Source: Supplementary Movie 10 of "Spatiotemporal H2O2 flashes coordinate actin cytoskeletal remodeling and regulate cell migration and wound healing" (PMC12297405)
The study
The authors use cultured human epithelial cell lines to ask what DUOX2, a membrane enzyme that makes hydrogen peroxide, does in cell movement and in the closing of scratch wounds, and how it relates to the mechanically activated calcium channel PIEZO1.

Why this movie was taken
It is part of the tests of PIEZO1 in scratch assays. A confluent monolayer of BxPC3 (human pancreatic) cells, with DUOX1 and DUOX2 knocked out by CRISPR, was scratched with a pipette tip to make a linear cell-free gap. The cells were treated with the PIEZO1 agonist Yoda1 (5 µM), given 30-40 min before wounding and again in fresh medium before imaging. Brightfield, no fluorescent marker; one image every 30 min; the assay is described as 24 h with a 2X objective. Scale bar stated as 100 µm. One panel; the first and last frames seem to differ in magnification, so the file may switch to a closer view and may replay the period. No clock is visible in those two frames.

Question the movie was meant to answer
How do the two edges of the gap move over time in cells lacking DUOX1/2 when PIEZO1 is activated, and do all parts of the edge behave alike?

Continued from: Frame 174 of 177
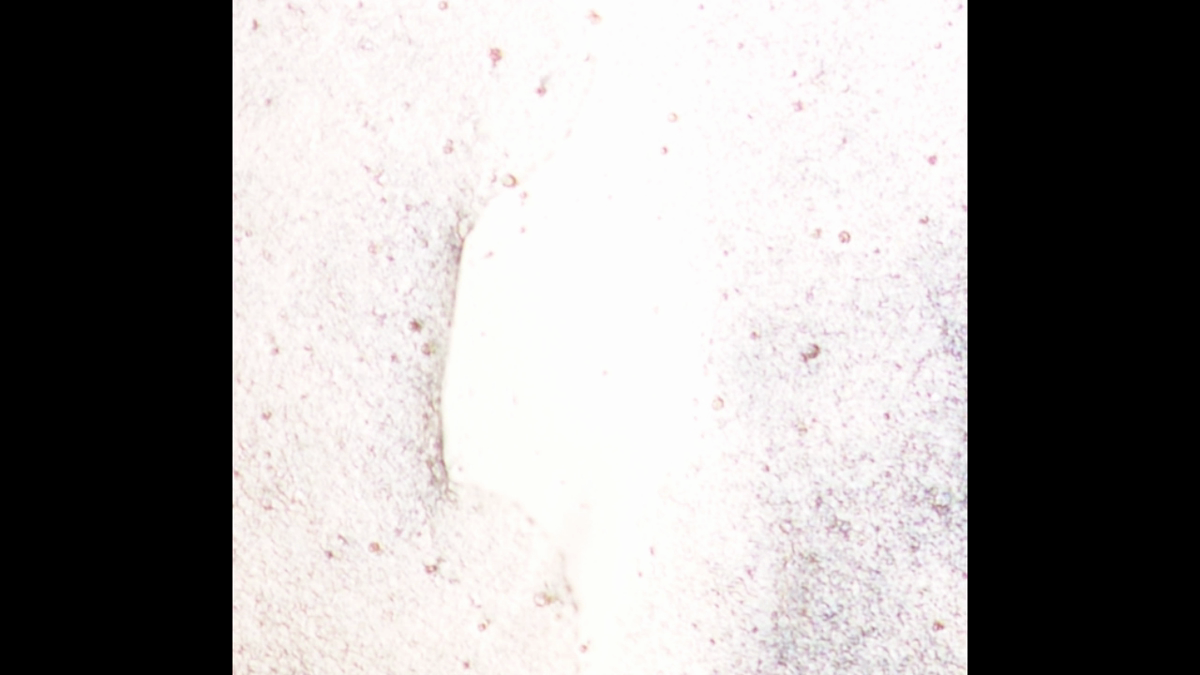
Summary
This epithelial sheet responds to losing neighbours on one side by spreading edge cells onto bare substrate while a strip of cells behind them follows, probably coupled by cadherins. Each distinct image stands for 30 minutes and lasts about 2.35 frames, so the wide view (frames 1-68) covers roughly 14 h and the closer view (from 69) replays its middle part and runs to about 22 h. The left sheet leads at first. Both fronts move fastest at about 5-9 h (frames 24-46), when the gap reaches about half its width. Meanwhile cells deep in the left sheet, and fewer on the right, move away from the gap, so the sheets stretch. At about 8-9 h two stretches of the left margin stop and stay put (46-69; replayed 104-135). Cells pile up behind the upper one, the crowding eases, and flank cells slowly fill its ends (157-174). About two-fifths of the gap remains at the end. PIEZO1 activity, calcium and actomyosin were not imaged.

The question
Largely answered for this field. Both edges move inward under Yoda1 without DUOX1/2, so neither DUOX peroxide nor freedom from the agonist is required for collective advance. The edge does not behave uniformly: left stretches stop while neighbours continue. The stalled rim never moves back measurably; rearward movement is confined to cells deep in the sheets. In the paper's companion movie, untreated wild-type edges retreat for about 10 h before advancing again, while untreated DUOX1/2-knockout edges close the gap by about 13 h with little rearward flow and with edge cells moving about twice as fast as here. Yoda1-treated knockout cells therefore look intermediate: slower than untreated knockout, but without edge retreat. The deep rearward flow could be a retraction that fails to reach the margin. These are single fields with different scratches, and the two movies compared contain no Yoda1-treated wild-type cells, so how Yoda1 and DUOX loss interact remains open.

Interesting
First, both arrested left stretches rest along one line of scrape marks on the bare surface. Pipette damage to the substrate may stop cells there independently of PIEZO1 (moderate confidence, since cells between the bays crossed the line). Recoating the surface, or using a barrier-made gap, would test it.

Second, the deep rearward flow starts at about 5 h and peaks just as the left margin stalls (flow: confident; link to the stall: a guess). Interior contraction opposed by edge crawling would explain both. Calcium imaging with traction force microscopy, with and without PIEZO1 inhibition, would test this.

Third, the bay shortens mainly from its ends beneath a smooth arc. In other epithelia, concave edges carry the thickest actomyosin cables while convex edges crawl (PMC4510701). Flank crawling is likely here (fairly confident); a cable is a guess. Imaging F-actin and phospho-myosin, cutting the rim by laser and inhibiting ROCK would separate them.

